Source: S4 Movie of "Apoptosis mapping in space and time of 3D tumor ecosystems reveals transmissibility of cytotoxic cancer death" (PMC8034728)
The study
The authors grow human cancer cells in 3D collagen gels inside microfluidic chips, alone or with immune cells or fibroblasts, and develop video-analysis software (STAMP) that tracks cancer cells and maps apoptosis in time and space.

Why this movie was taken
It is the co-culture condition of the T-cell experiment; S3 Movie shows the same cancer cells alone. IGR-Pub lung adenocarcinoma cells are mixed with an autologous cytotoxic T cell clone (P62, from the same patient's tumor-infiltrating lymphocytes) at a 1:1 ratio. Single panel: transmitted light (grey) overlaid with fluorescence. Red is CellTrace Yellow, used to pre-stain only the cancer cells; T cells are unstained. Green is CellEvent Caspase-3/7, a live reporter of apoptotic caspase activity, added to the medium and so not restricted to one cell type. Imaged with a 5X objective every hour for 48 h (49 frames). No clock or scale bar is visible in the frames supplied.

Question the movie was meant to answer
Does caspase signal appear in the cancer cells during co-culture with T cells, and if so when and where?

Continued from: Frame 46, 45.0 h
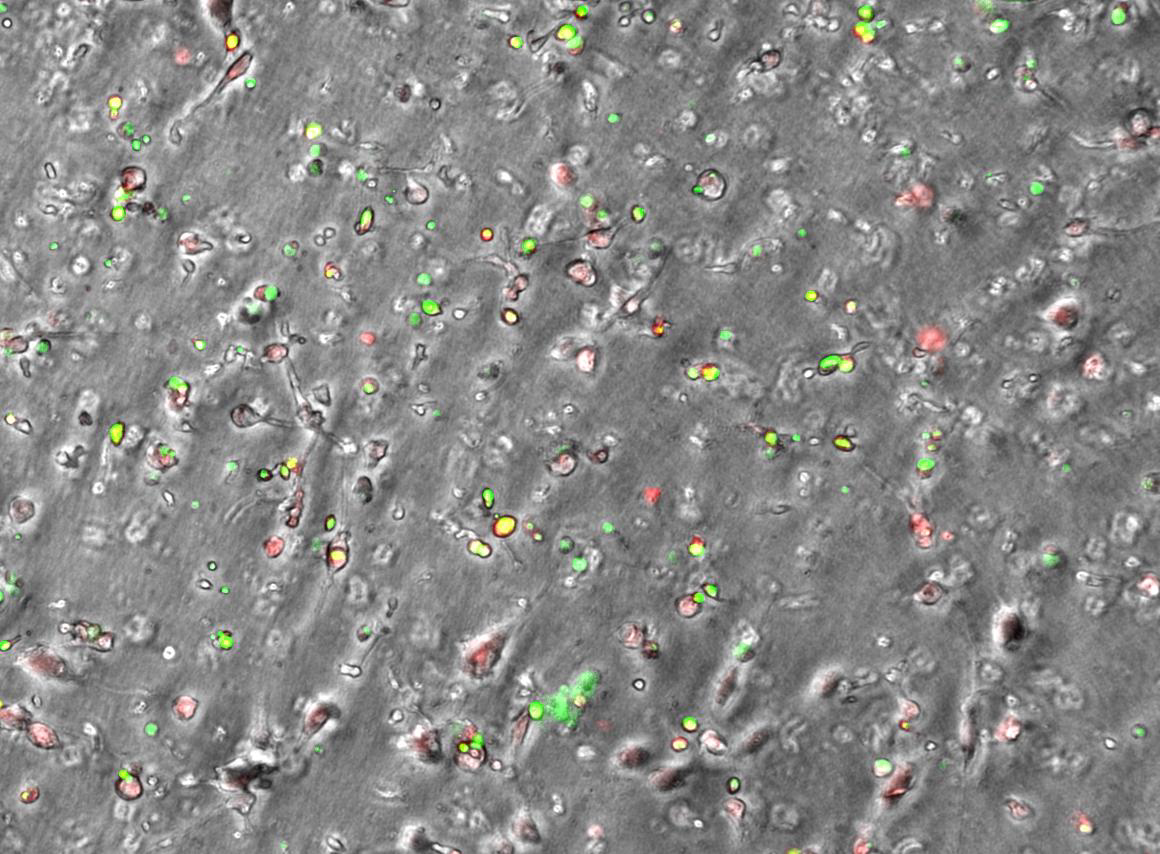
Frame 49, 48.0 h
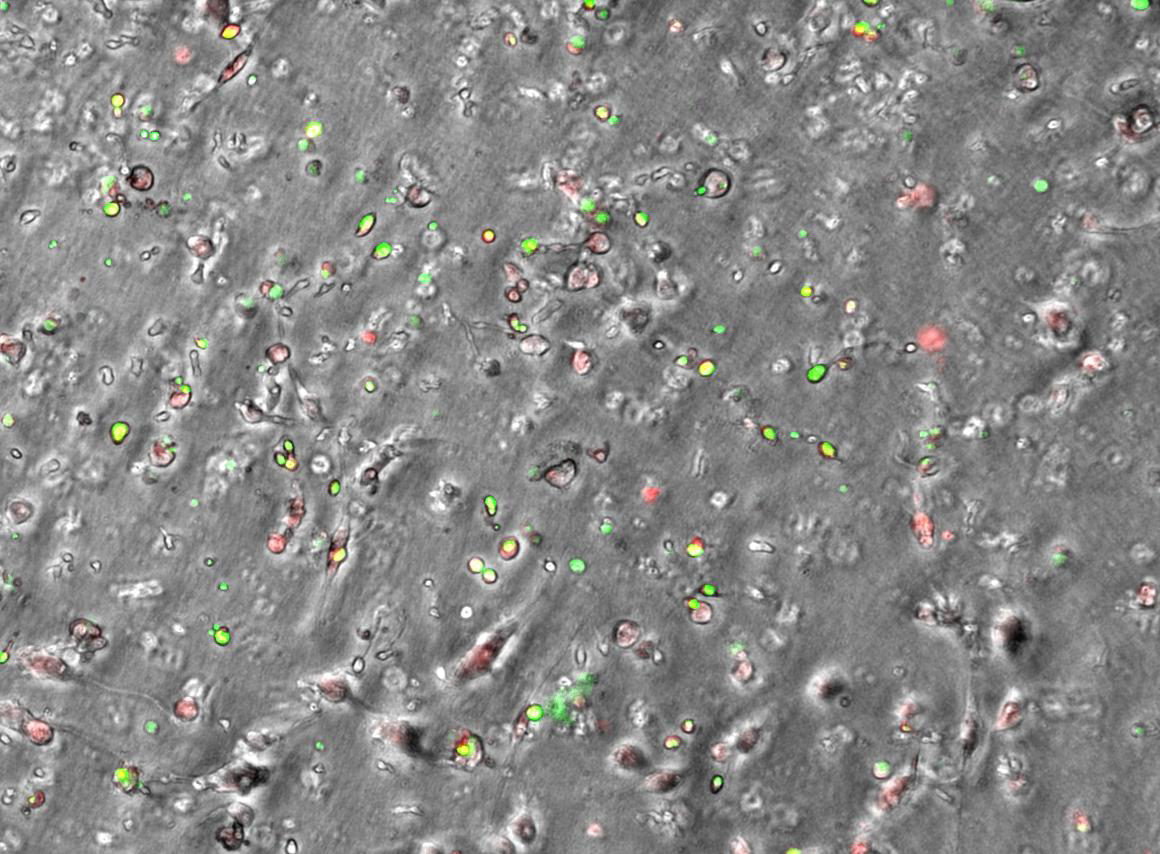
Apoptotic cells are mostly being dismantled in this final interval, with no unambiguous new cancer-cell death. The two compact caspase-positive bodies left by the daughters that died after dividing press together, part at 46 h, touch again at 47 h and lie just separated at 48 h; they were two bodies all along, so this is movement, not new fragmentation. Their brightly double-positive neighbour dims by 46 h, leaving reporter in a spot within a CellTrace rim, perhaps through condensation and partial leakage. The diffuse CellTrace-negative material also fades, its positive area roughly halving between 45 and 48 h, and positive bodies across the field decline from about 100 to about 90. Loss of old signal now outpaces new activation, with focus a possible minor contributor.

Survivors remain active: the triangular cell stretches back into a spindle, reporter-negative, and another negative cell near centre spreads into a wedge beside unlabelled bodies. The tapered cell with an internal positive body stretches into a spindle without breaking up. It can be followed back to the spread cell that met a ragged corpse at about 10 h, which strongly favours carried or engulfed debris over its own death.

Overall, caspase signal arose in scattered cancer cells from the first hours onward. Some sequences fit T-cell killing, but attributing the excess death to T cells needs comparison with cancer cells alone.

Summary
Lung cancer cells and cytotoxic T cells shared a collagen gel in which cancer cells spread, divided and died side by side. At 0 h most labelled cells were round and caspase-negative, with about eight positive sites. Positive bodies rose to about 38 at 8 h, 68 at 17 h and 100 by 25–29 h, then levelled off and fell to about 90 at 48 h. Positive bodies overlapping CellTrace peaked near 80 at about 24 h and then halved, as corpses fragmented or lost both dyes, probably through membrane rupture. Death came cell by cell. Collapse often preceded detectable reporter, by up to three or four hours.

Unlabelled, probably T, cells kept relocating. In other systems such cells kill by perforin and granzymes or death receptors; this movie does not show which route acts here. Divisions were likely at 19–22 h, where two negative daughters resulted, and at 29–33 h, where both daughters turned positive by 37 h. By 48 h the CellTrace-labelled area had fallen by about 73%, through death, dilution by division or spreading, and dye loss or bleaching. Some survivors remained well spread.

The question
Yes: caspase signal appears in cancer cells, a few at 0–2 h, rising steadily to about 25 h, with new cases to at least 40–42 h. Positives are scattered through the field, with local groups but no advancing front. In the companion movie of cancer cells alone, the same measurement gives none at 0 h, about 7 at 8 h, 17 at 24 h and 42 at 48 h, labelled area falls only about 36%, and distinct labelled objects do not decline (186 to 216, against 166 to 109 here). T-cell co-culture therefore goes with earlier and roughly five- to six-fold more caspase signal by 24 h, about five-fold for bodies overlapping CellTrace. This supports T-cell killing, but it is one field per condition, dying T cells add positives, and no non-specific T-cell control is available. The best single sequence is at 21–25 h: an unlabelled body nearby, collapse, then reporter. Cases at 4–9 h and 25–27 h also place contact before damage or reporter. Hourly images and unlabelled T cells limit proof of contact and identity.

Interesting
1. Cancer cells carry dead neighbours. A spread cell reached a ragged caspase-positive corpse at about 10 h, held its positive body by 12 h, rounded, and was a spindle with the body still inside at 48 h. Such cells would be miscounted as dying. Cancer cells take up dead cells in other work [PMC6695441]. Confidence is high for association, moderate for engulfment. Confocal imaging with a pH-sensitive dye on corpses would test it.

2. Several cells rounded smoothly, split, and gave small bodies that turned caspase-positive within hours (14–21 h, 31–37 h). Division may be a vulnerable moment, or T cells may hit daughters, or sublethal hits may disturb mitosis. Elsewhere, T-cell contacts cause sublethal DNA damage that adds up over serial hits [PMC8410835]. Confidence is moderate for the sequence, low for cause. A nuclear label, labelled T cells and division-linked death rates in both conditions would test this.

3. CellTrace-poor positive bodies accumulate, from about 2 at 0 h to about 50 at 42–48 h, even as double-positive ones fall. Some may be dying T cells; others clearly derive from cancer cells that lost dye (23–29 h). Confidence in mixed origin is fairly high. Stable, distinct nuclear labels plus a membrane-rupture dye would correct death counts.

